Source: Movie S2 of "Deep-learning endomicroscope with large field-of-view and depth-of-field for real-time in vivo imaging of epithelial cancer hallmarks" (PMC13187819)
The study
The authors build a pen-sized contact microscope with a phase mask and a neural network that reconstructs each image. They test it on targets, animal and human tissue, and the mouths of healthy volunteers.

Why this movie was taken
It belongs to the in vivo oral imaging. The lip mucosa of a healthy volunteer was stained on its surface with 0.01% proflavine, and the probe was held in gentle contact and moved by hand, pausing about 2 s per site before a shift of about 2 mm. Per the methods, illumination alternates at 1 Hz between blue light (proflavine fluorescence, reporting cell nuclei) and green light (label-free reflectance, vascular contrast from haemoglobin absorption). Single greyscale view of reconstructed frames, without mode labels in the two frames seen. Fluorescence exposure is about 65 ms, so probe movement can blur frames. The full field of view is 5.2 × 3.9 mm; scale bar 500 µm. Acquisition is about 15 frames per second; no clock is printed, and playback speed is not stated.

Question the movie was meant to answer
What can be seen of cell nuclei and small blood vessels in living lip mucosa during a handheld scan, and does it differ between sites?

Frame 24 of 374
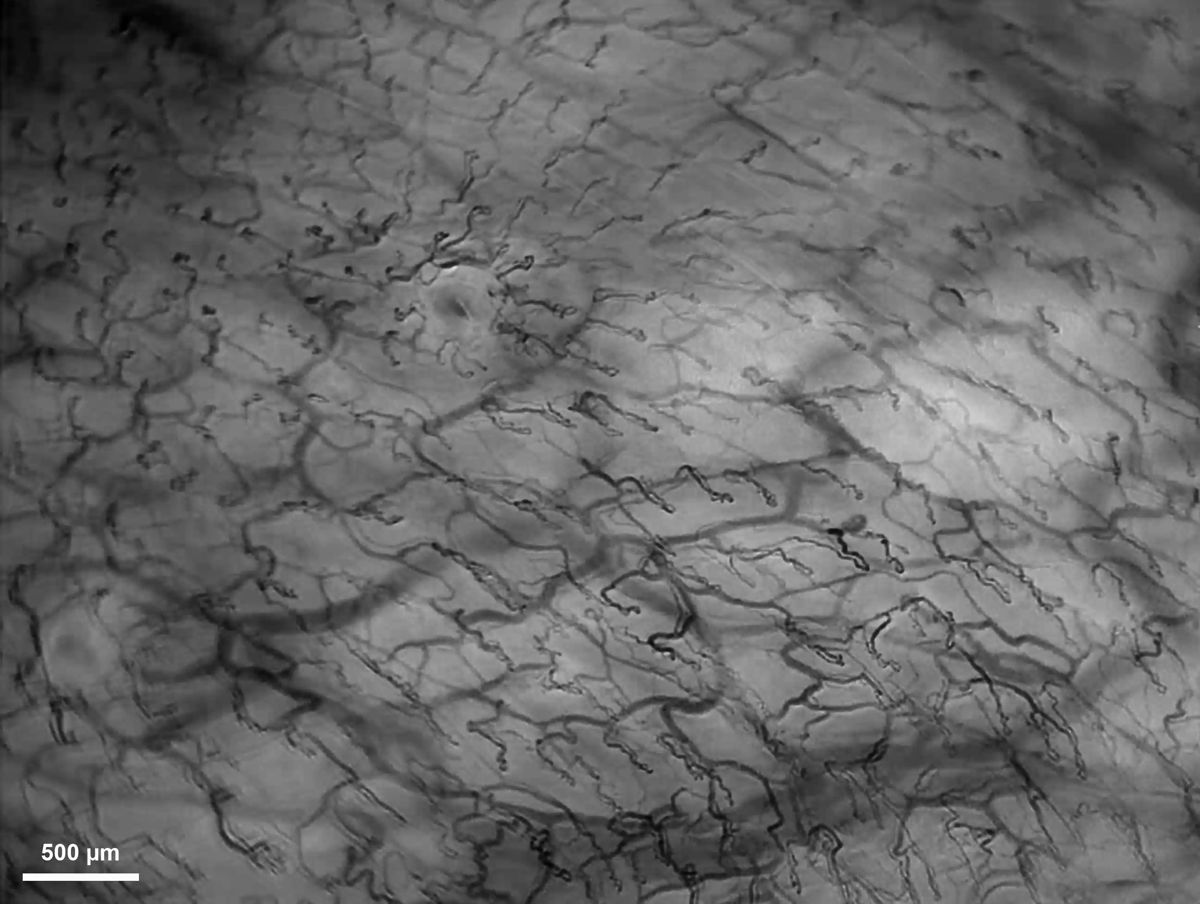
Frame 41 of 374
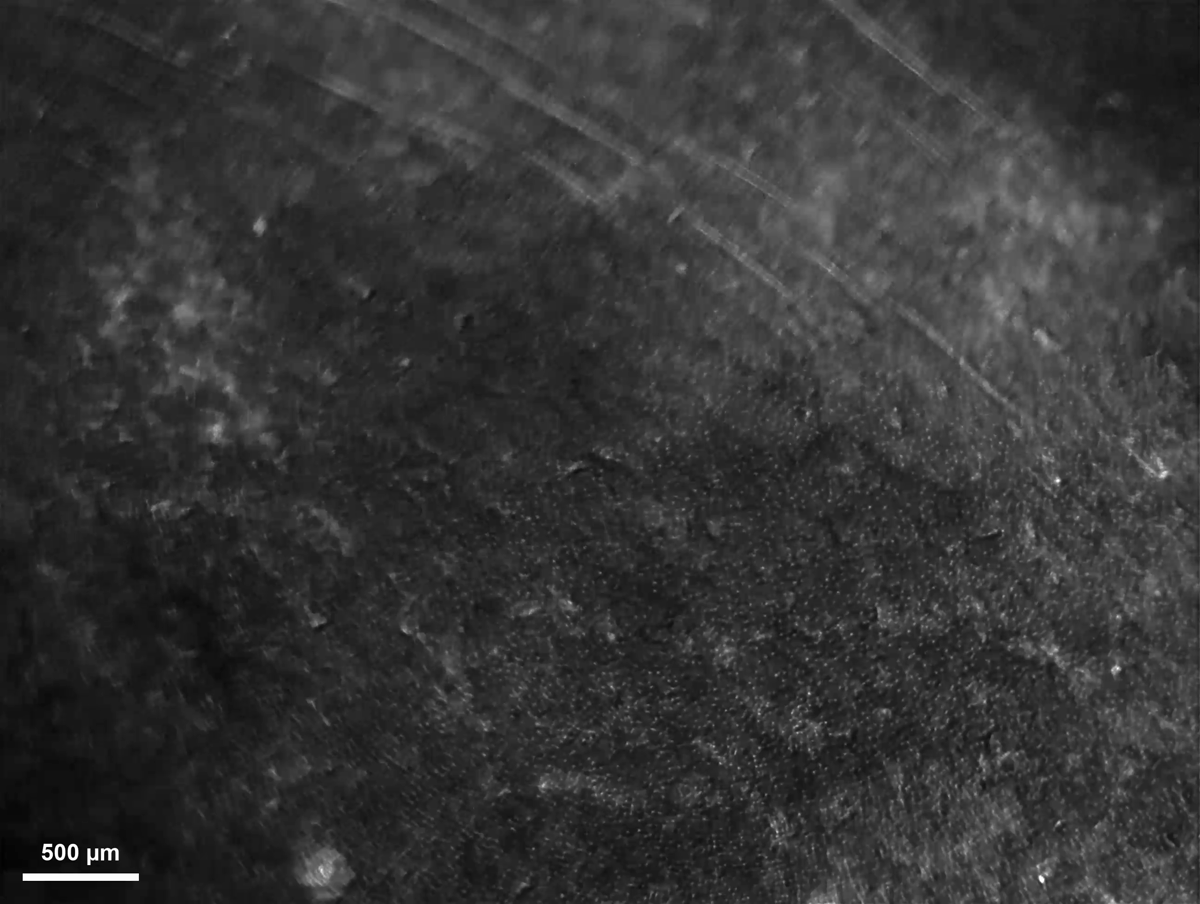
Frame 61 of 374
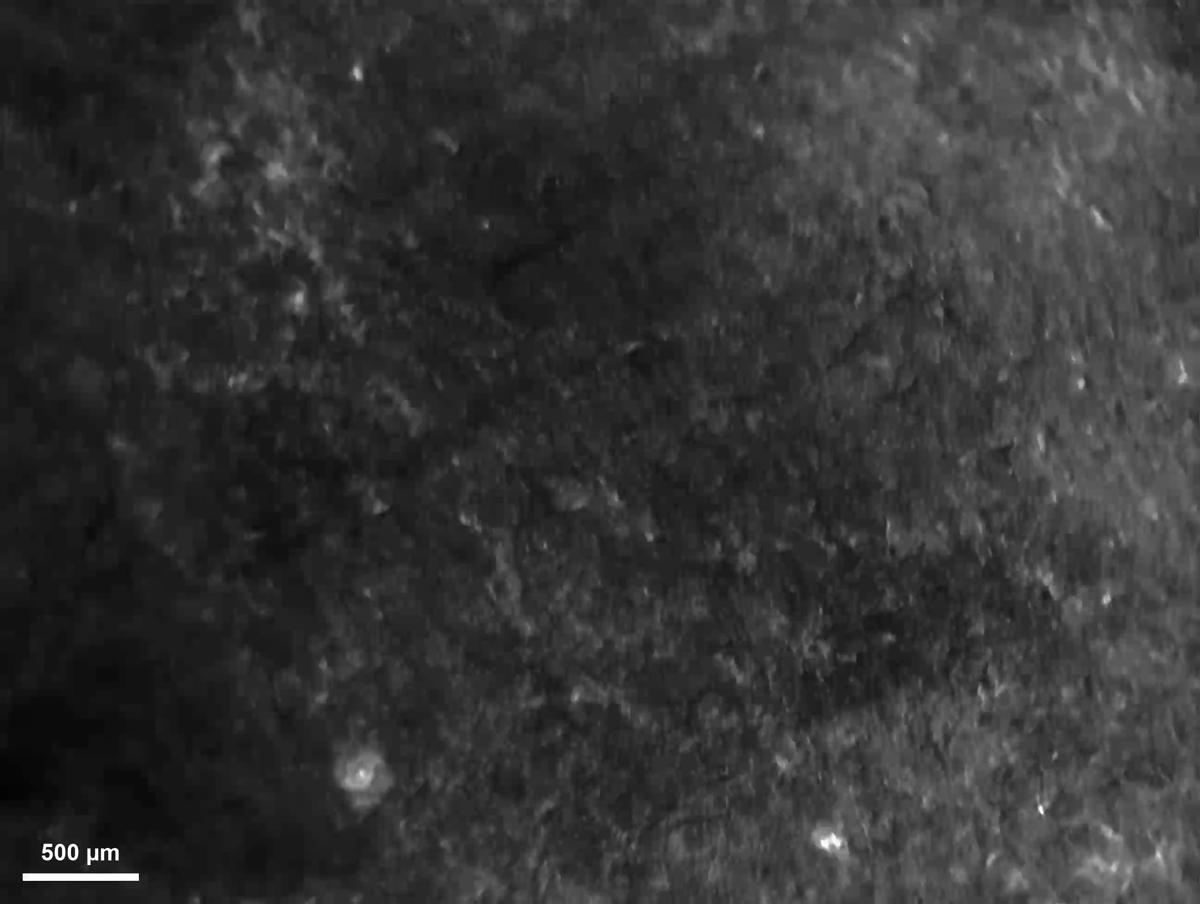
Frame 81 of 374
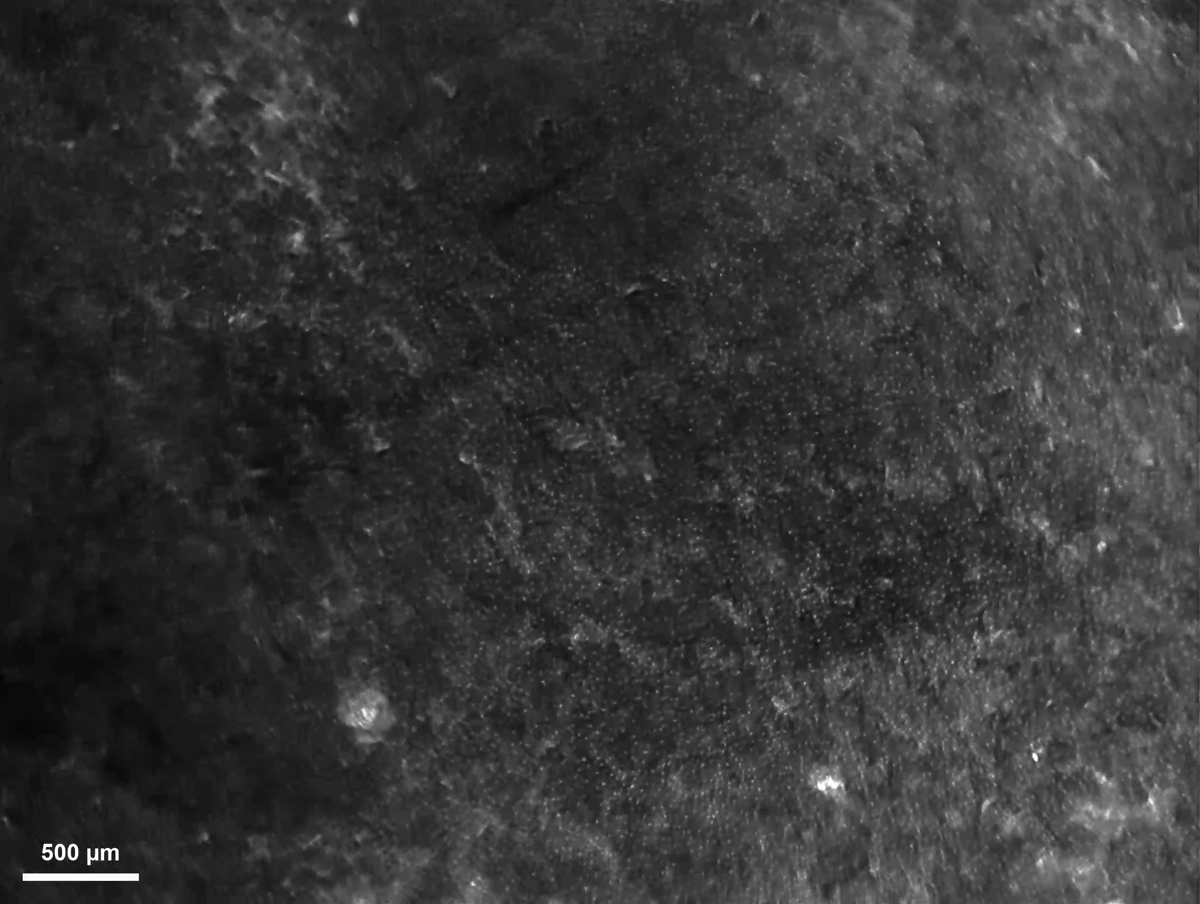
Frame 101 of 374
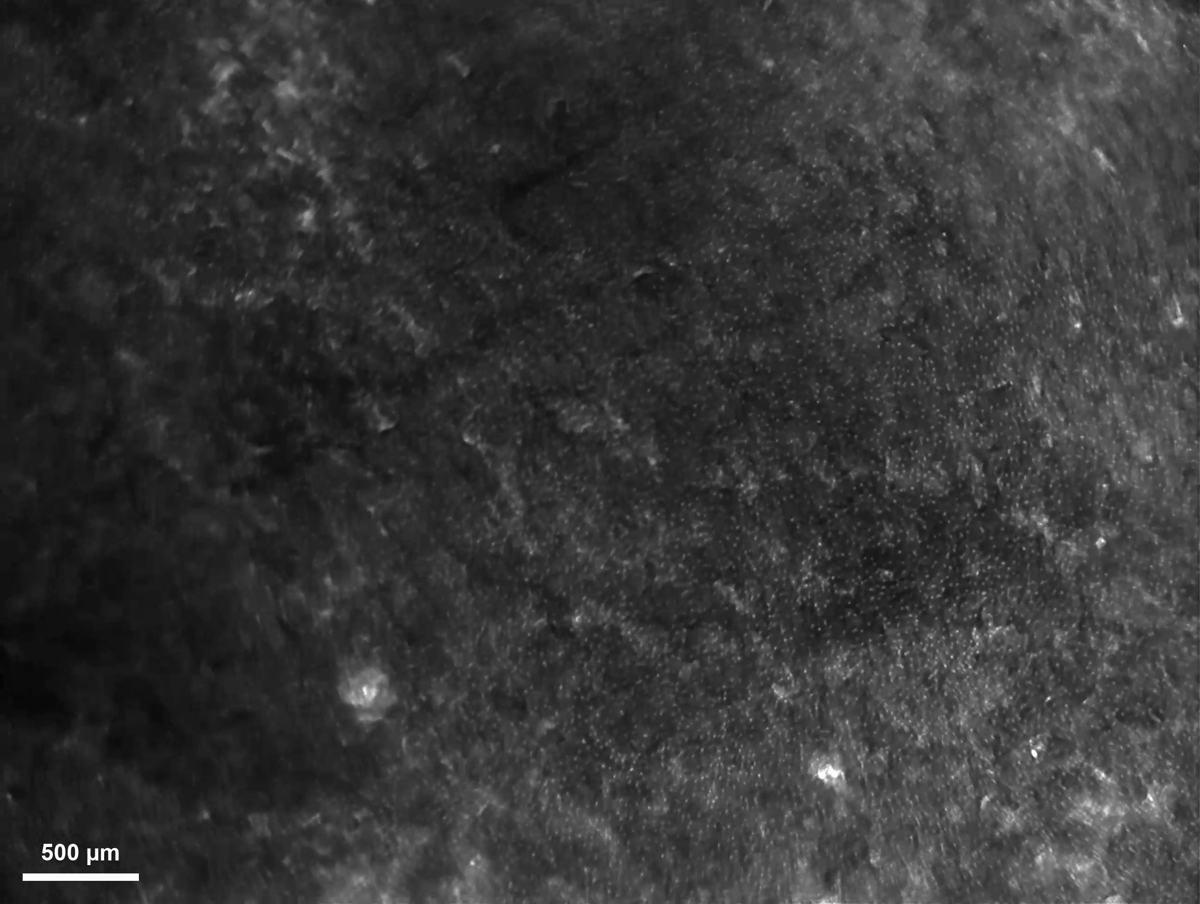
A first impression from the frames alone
Capillary loops appear to re-aim when the mucosa is dragged. Frames: at rest in frames 24-32 many hairpins lean obliquely. After the first slide, in frames 64-86, hairpins in what looks like the same neighbourhood point more nearly along the slide path, and loops at later sites mostly lean similarly. Inference: loop tips sit near the gripped epithelium and loop bases sit in the moving lamina propria, so shear would tilt each papilla. Loop angle could then be a built-in shear gauge, and clinical grading of loop shape or length could depend on scan direction. Loop identity was judged by eye from an arch-shaped landmark, so confidence is moderate to low.

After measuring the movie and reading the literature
Dragging the probe turns lip capillary loops
In one scan of one volunteer's lip, all 15 matched capillary loops turned, by about 10 to 14 degrees in the middle, when a handheld microscope first slid, while the stained surface lagged about 0.15 mm behind the vessels; more than half of the turn was the whole vessel sheet deforming, and the cause was not tested.

First, the limits. The tests that would settle the cause, a reversed scan and a lift-and-replace scan, are not in this movie, and loops were not tracked in the other three movies opened. What follows rests on one slide in one volunteer.

The first reader thought hairpin capillaries in lip mucosa changed direction when the probe first slid, judging by eye. Tracking confirms it. All 15 followed hairpins turned towards the slide path: median 10.5 degrees at frame 53, 13.8 at frame 73, and 12.2 at frame 93 after the pause.

Layers did move apart. Proflavine-stained surface features moved about 34 pixels (150 micrometres) less than the vessels beneath, in one sense at 182 of 182 points. Two later slides of similar or greater length changed this offset by only 2 pixels, and the 16 loops tracked through one of them had no mean turn. That argues against an optical cause and fits a contact that loads and then slips. Friction is the likely driver, but this is inference. A fourth slide moved the offset the other way, which simple load-then-slip does not predict; only four of its nineteen loops tracked, and they turned 6 degrees.

The proposed mechanism at the loop is not established. The wider vessels themselves rotated and stretched, and this predicts more than half of the turn. The remaining 3 to 5 degrees was positive in 12 of 15 loops, but pairs of wider-vessel points left out of the same fit gave 3.7 +/- 5.6 degrees. Tips moved 2.8 pixels across the loop axis where the surface lagged 40.6. Local lag did not predict a loop's residual within this slide. Timing also disagrees in part: nearly half the lag was present when the turn was only 2.4 degrees, and the lag then eased while the turn held steady. Most of the shear probably lies above the loops, so loop angle is at best a weak shear gauge. A change of probe tilt or pressure could supply the rest.

The source text and SI passages read do not mention this; frames were chosen for small offset, and nuclei and vessels were stitched separately. Fig. 5 shows stills only. SI Fig. S1, a lip comparison at different depths, was not opened. That contact imaging deforms tissue is known (PMC5589933). What is left as new is the measured loop turn and layer lag in one scan. Seven searches found no earlier report, which is not proof of absence. No clinical claim about loop grading is supported.

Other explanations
1. Whole-sheet in-plane strain alone, no loop tilt. For: predicts 6.3-6.5 deg; control pairs 3.7 +/- 5.6 deg residual; no lag-residual relation. Against: 12/15 residuals positive. About 50%; compatible with friction as driver. 
2. Probe tilt or pressure change alters the projected angle of slanting loops. Not excluded; could supply the residual. About 20%. 
3. Colour or depth optics mimic the lag. A fixed offset cancels; a depth-dependent magnification should return on every long slide, but B and D give 2 px. About 5%. Optics would not turn loops. 
4. Loose surface film or debris, not gripped epithelium, carries the fluorescence motion. Nuclei-like texture is visible but depth was not measured. About 15%. 
5. Wrong loops matched. Overlays and frame-by-frame tracks argue against. <2%. 
6. Timing mismatch between colours: frames adjacent and the lag persists in the pause. <3%. 
7. Network-invented detail: smooth over many frames and also in wide vessels. <3%.

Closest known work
PMC5589933 (opened, deformation passages): nearest opened paper. Same: handheld contact video-mosaicking suffers tissue deformation from angle and pressure at the lens-tissue contact, and cites earlier deformation correction. Differs: reflectance confocal microscopy of skin, treated as a nuisance, no loop angle and no surface-to-vessel offset. Left as new: a measured turn of matched loops and a lag between nuclei and vessels in one lip scan. 
PMC13187819 (source, opened in part): same data, no deformation analysis found. 
PMC11735778 and PMC12650301 (not opened, abstracts only): soft-tissue friction; oral videocapillaroscopy. 
From memory, unverified: robotic endomicroscopy work on a tissue 'loading distance' before slip; not found in searches. Searches 27, 28, 29, 34, 35, 38, 39 returned nothing on scan-driven loop turning.

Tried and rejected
Tips riding with the gripped surface: rejected as the main account (2.8 of 40.6 px). Whole-field correlation mixes layers and cannot show the lag. The first dense run stopped after slide A plus one field and was redone more coarsely. Checks failed or printed nothing. Slide E: 4 usable loops of 19, two dropped as mistracks. Slide B: 16 of 21 loops, SD 10.5 deg, probably some mistracks. One 'deeper' point (D12) sits on a thin vessel near a loop tip, so the deep set is not purely deep. Not run: reversed or lift-and-replace scan, loop tracking in S1 (slides the opposite way in the image), S3 or S4.

